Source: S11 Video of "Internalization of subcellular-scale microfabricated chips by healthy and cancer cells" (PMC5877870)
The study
The authors make micron-scale, multilayered chips ("tags") on silicon wafers as test structures for future wireless cell sensors. They add them to cultures of mouse melanoma, human breast cancer, human colon cancer and normal human skin fibroblast cells, and film the cells and tags together. The tags do not resonate and were given no lipofection or special functionalization.

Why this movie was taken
It is the normal-cell case, for comparison with the cancer lines. It is a single-panel, bright-field time-lapse of healthy human skin fibroblasts (HS895.SK) with tags of 12 µm × 12 µm, about 1.5 µm thick, containing two stacked spiral aluminium coils encased in silicon oxide. There is no fluorescent marker; grey levels are transmitted light only. Tags in PBS were added soon after the cells were put in glass-bottomed wells, at about one tag per five cells, in DMEM medium at 37°C and 5% CO2. Frame interval, total duration and scale bar are not given; the tag's known size is the only stated length reference.

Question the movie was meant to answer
How do a normal fibroblast and a tag of this size behave towards each other over time?

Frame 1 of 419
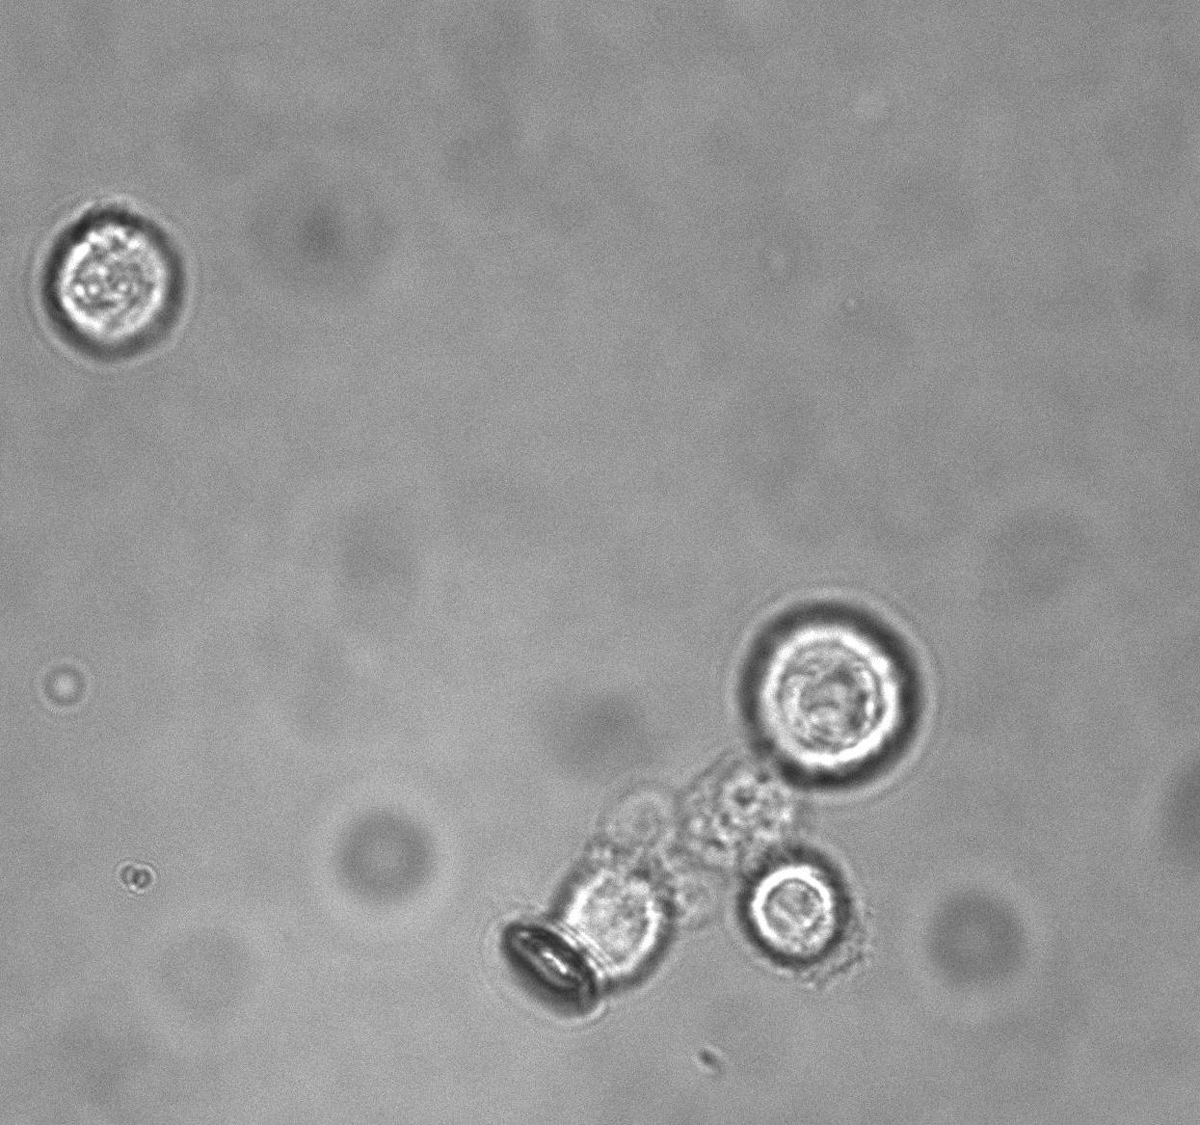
These are normal human skin fibroblasts just settled from suspension, still rounded and not yet spread. Fibroblasts normally attach through integrins to matrix proteins adsorbed on the glass, then push out actin-driven lamellipodia, flatten and crawl, probing what they touch. They are not professional phagocytes, though in other work they do engulf collagen fibrils and beads through integrins and actin. The experiment asks what such a cell does with a rigid silicon-oxide plate about as wide as itself: ignore it, hold it, drag it or internalise it.

At present the cortex still dominates cell shape. Judged against the 12 µm tag, the round cells are roughly 12–18 µm across, with smooth refractile rims and no lamellipodia. One cell already touches the tag, which stands tilted, nearly edge-on, with a face against the cell's flank. The cell's edge looks flush with that face, so adhesion is likely, but chance settling could look the same, and nothing shows engulfment. On its far side lie pale vesicle-like blebs and a granular, low-contrast body linking it to two rounder neighbours. These may be blebbing or a damaged cell from detachment; a single frame cannot tell. The isolated cell, without a tag, offers a useful comparison.

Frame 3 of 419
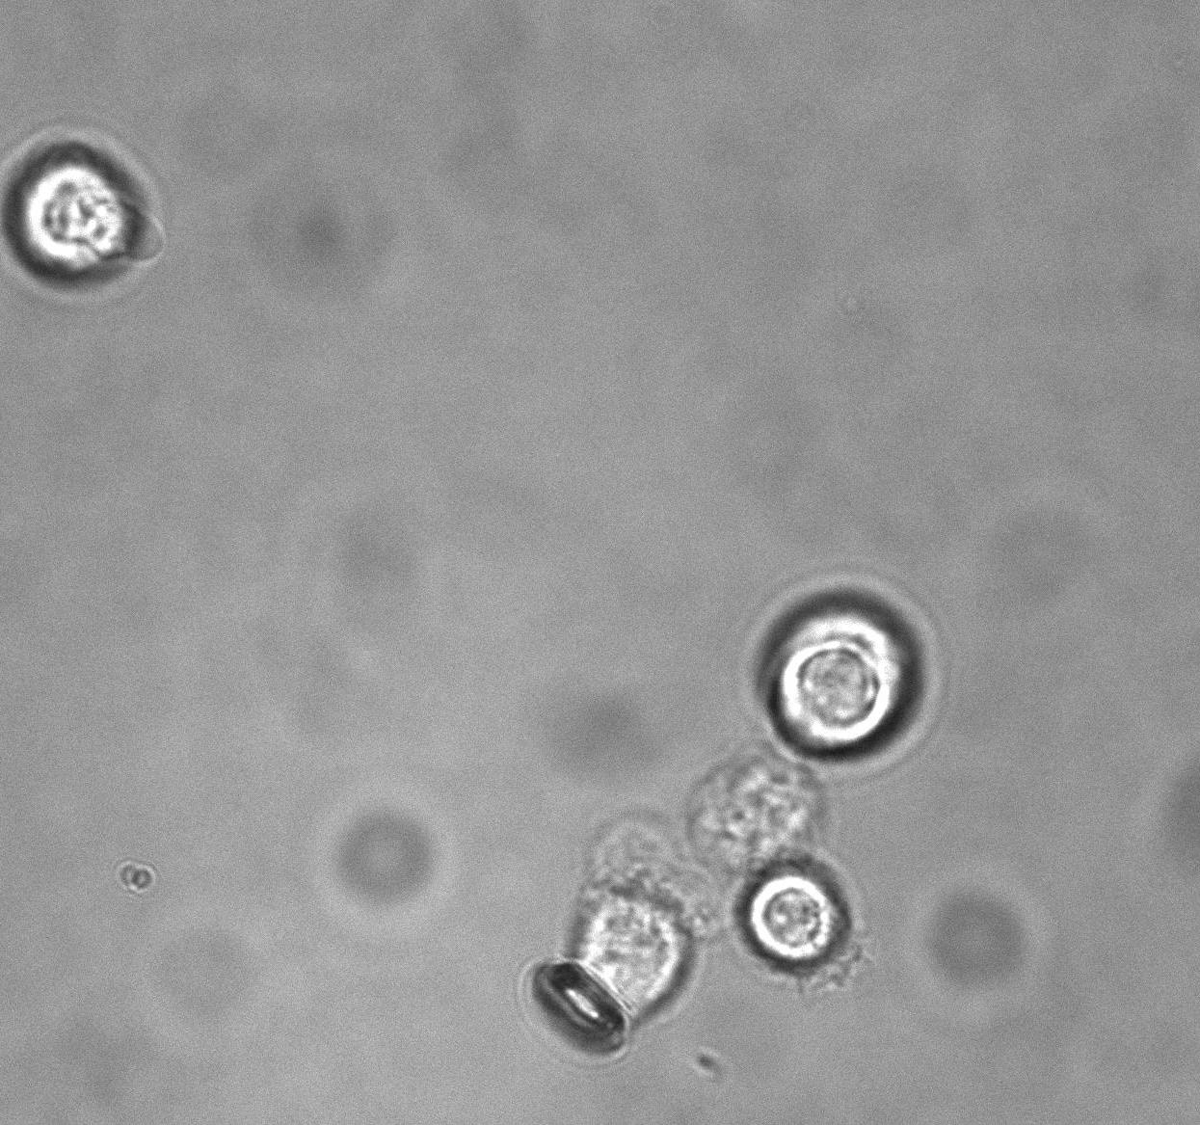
The fibroblasts are still rounded and weakly anchored, but their cortex is active. The isolated cell, which has no tag, goes from a smooth outline to thin, clear bulges and then to a single clear bulge on another side, while shifting several micrometres. These look like blebs: actomyosin contraction pressurises the cytoplasm, membrane lifts off the cortex, and actin probably reassembles beneath it and pulls it back. Because this cell blebs without a tag, the tag is not needed to provoke blebbing.

The tag and its cell move about 3–6 µm in the same direction while nearby small particles stay put, so this is not stage drift. The tag rocks but its face stays flush with the cell, which favours adhesion over chance settling, though the receptors are unknown. No membrane wraps its free side. Opposite the tag, the pale blebs have become a broader, granular cap, perhaps as cytoplasm enters them. The granular "link" now has its own round outline, suggesting a separate, possibly damaged cell or a large bleb.

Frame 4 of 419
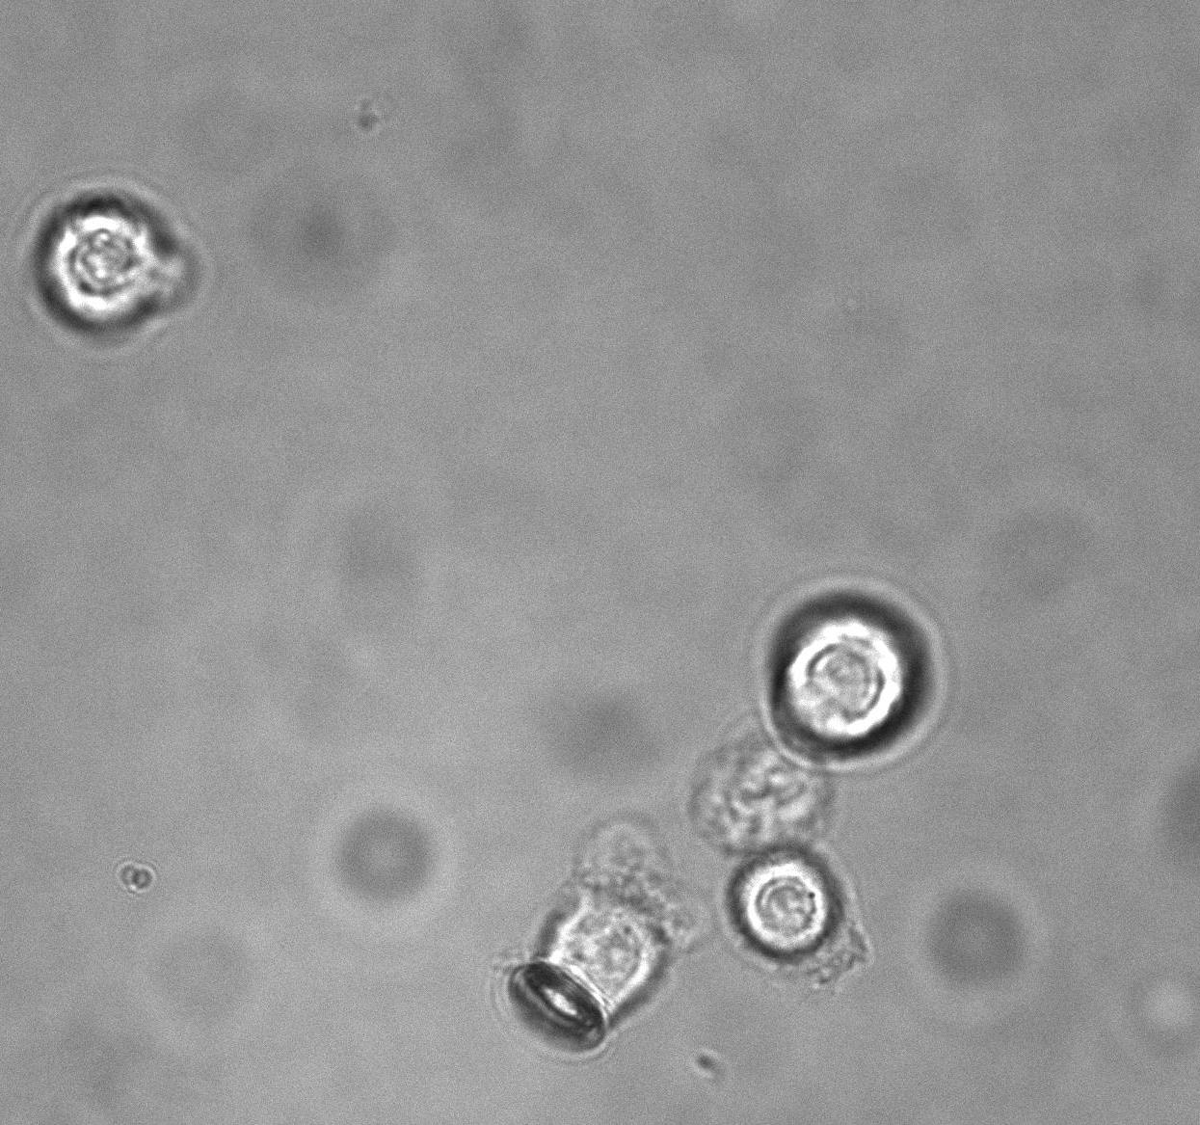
The fibroblasts are still rounded, and their blebs are turning over. In the isolated cell, the clear bulge of the last frame has become a broader protrusion on the same side, joined to the cell body by a neck of granular cytoplasm. Cytoplasm has probably flowed in behind the detached membrane, with cortex perhaps reforming beneath it. The cell also shifted about 5–6 µm, partly toward that side, but while so weakly anchored it could simply be rolling or drifting.

The tag and its cell moved together again, about 3 µm, while nearby debris stayed put. The cell now meets the tag across nearly its full face, with fairly straight flanks running to the tag's edges, which strengthens the case for adhesion. Faint wisps near one corner could be membrane, but the free face remains uncovered.

The smallest round cell extends a larger, ragged fringe, possibly an early ruffle. The granular body keeps its own outline, and a thin, clear bulge now appears beside it, again suggesting a separate cell.

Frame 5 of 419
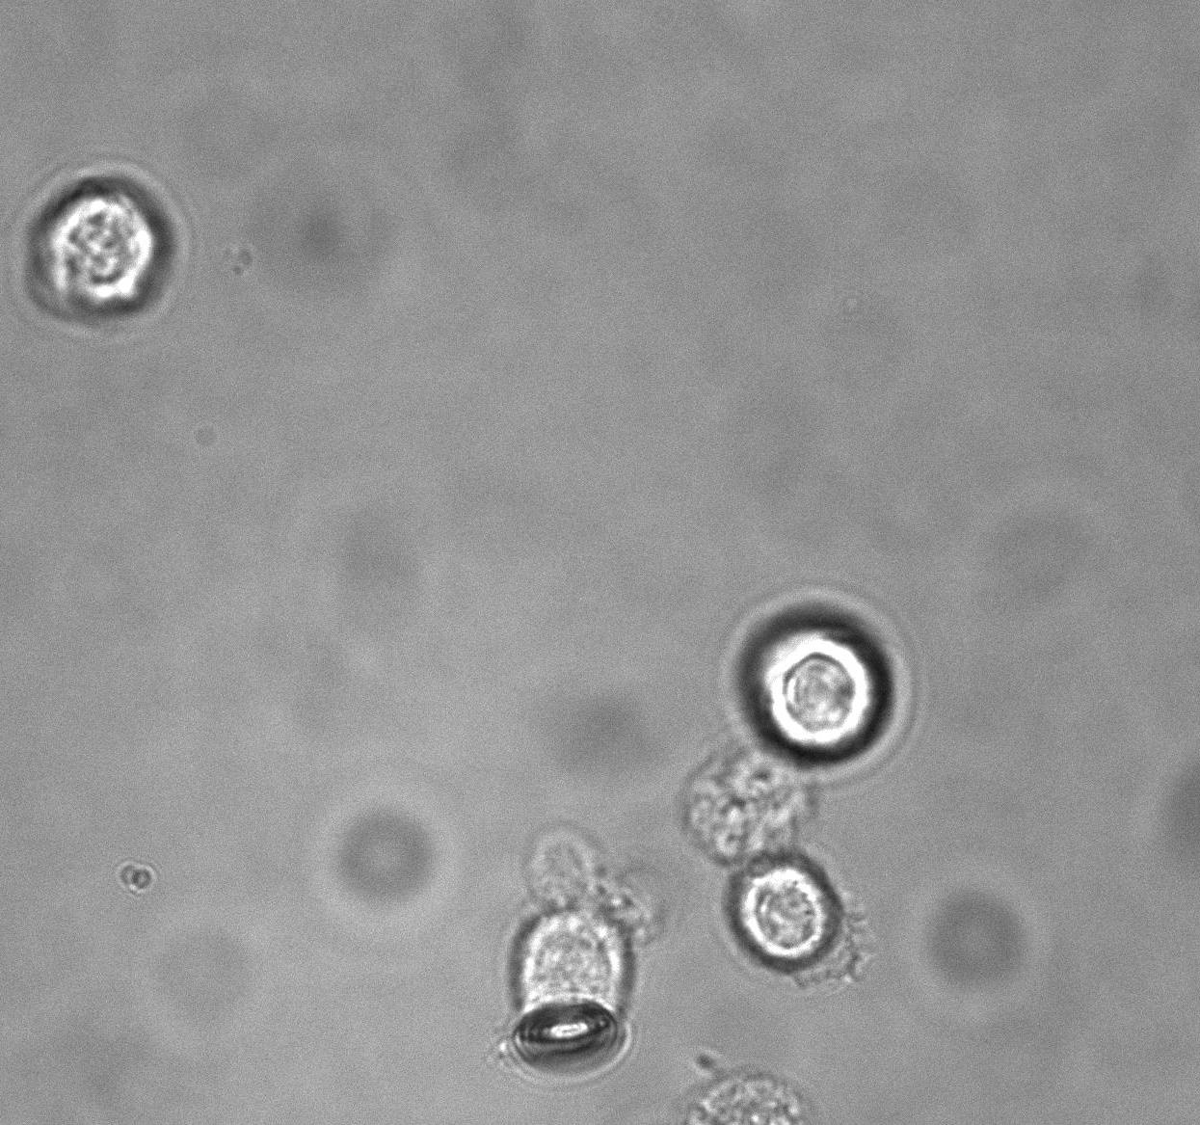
The cell and its tag now behave as one mechanical unit. The tag has swung by about 40° and the cell's long axis by nearly the same angle, with the face still flush and the flanks ending at the tag's edges. Loose contact would probably have slipped or opened a gap, so this is the best evidence yet for adhesion. The turn itself could come from cortical contraction or from passive tipping of a weakly anchored cell; fixed debris rules out stage drift. The free face remains uncovered.

Opposite the tag, the cap has separated into a smooth, pale lobe and a ragged, granular one, so blebs there are still being remodelled. The isolated cell has withdrawn its broad protrusion and is nearly round again, consistent with actomyosin retraction.

The smallest round cell keeps its fringe, now ragged and finger-like, which favours persistent actin-based protrusion over a passing bleb. Another granular, low-contrast body has entered nearby, so such bodies probably are separate cells, perhaps damaged.

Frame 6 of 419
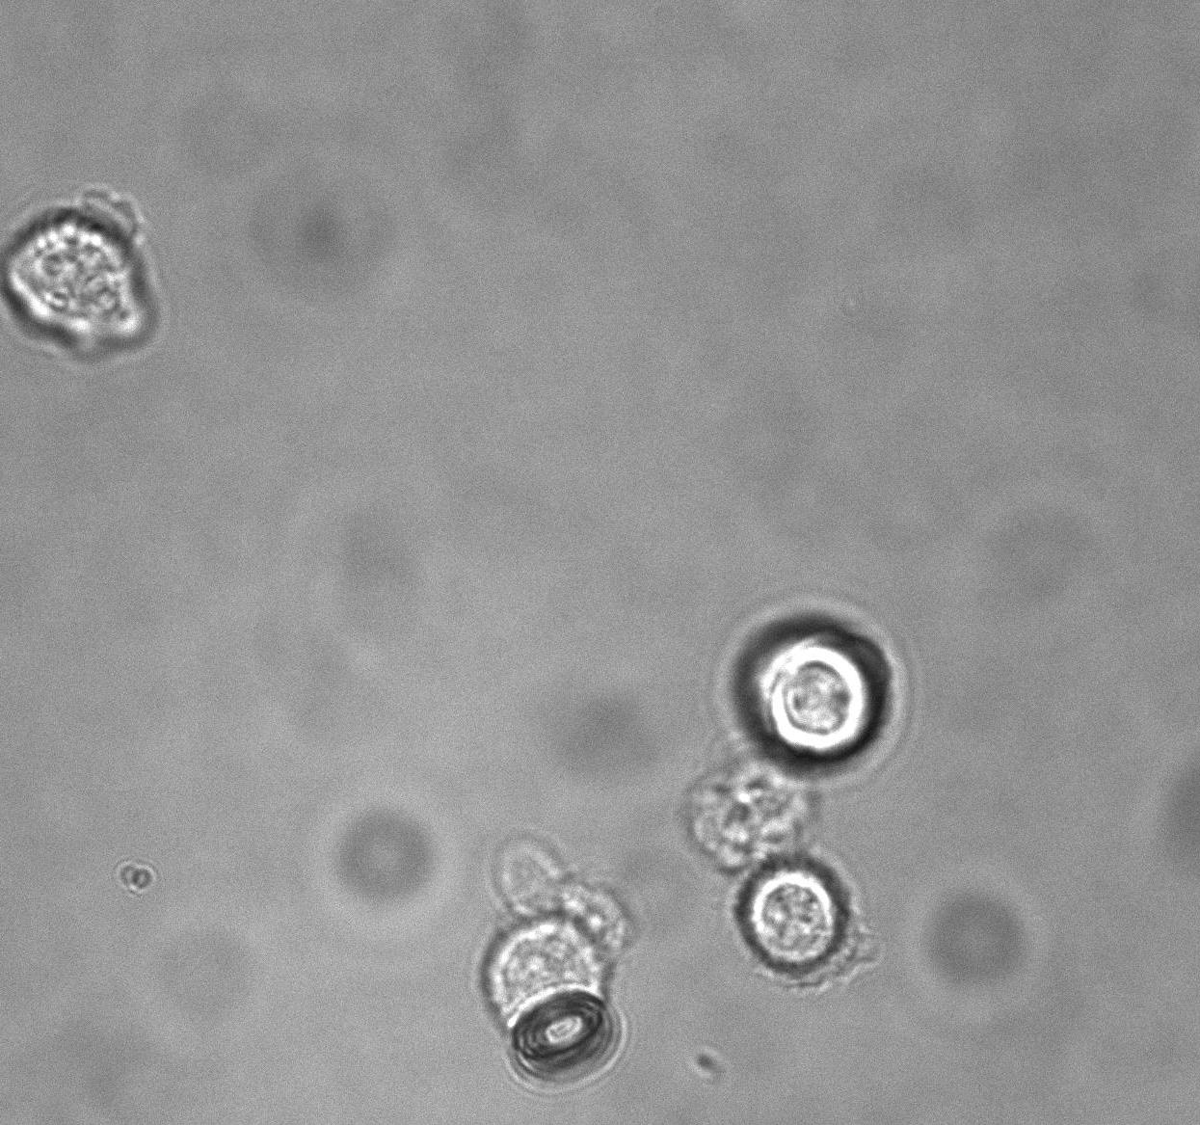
The isolated fibroblast is starting to break its round symmetry, probably as cortical tension becomes uneven and actin pushes at local sites. Its outline is now angular, with a blunt corner and a shallow indentation. Its interior granules are easier to see and its refractile edge is weaker, which suits a slightly flatter cell, although a focus change could add to this. A thin, scalloped membrane flap has appeared on the side away from its roughly 5 µm shift. It may be an early ruffle or a collapsing bleb, so true spreading is not yet established.

The tagged cell has shortened and rounded while pivoting with the tag by another 20° or so. The tag's centre barely moved, so the cell swung around it and contact held, further supporting adhesion. No membrane covers the free face. The granular lobe opposite has become rounder, suggesting continued bleb remodelling.

The smallest cell keeps a reduced fringe. The lower granular body has left the view while debris beside it stayed, so it was only loosely attached.

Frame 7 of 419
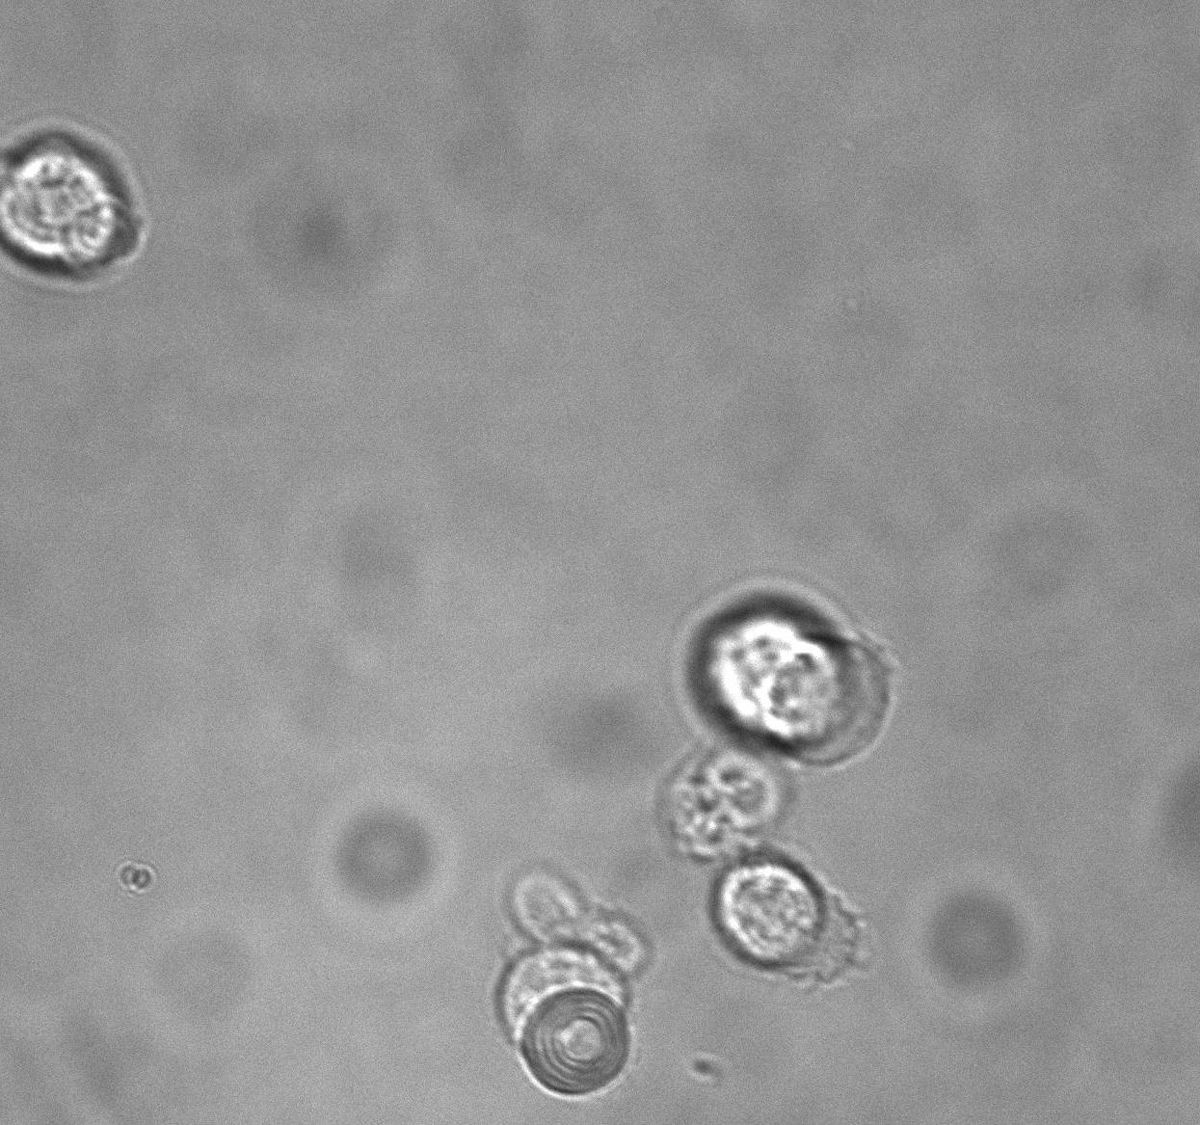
The tagged fibroblast and its tag have rolled together, so the tag is now almost face-on, its concentric coils visible, and overlaps the cell. If the face stayed bonded, part of the cell must lie above or below it; hinging at one edge would look similar, and the tag hides the contact. Overlap is not uptake: roughly half the rim still projects beyond the cell, with no membrane around it.

The largest cell has raised a broad, clear, smooth-edged bulge, about 5 µm deep, while its body moved about 5 µm the opposite way. Cortical pressure has probably detached the membrane. The granular body and smallest cell moved the same way, so the three are probably adherent, although local flow could also move them. The granular body now shows a clear, rounded compartment beside its granules, and the smallest cell's ragged fringe has widened.

The isolated cell has rerounded after shifting about 9 µm, so last frame's angular shape was transient, not the start of spreading.

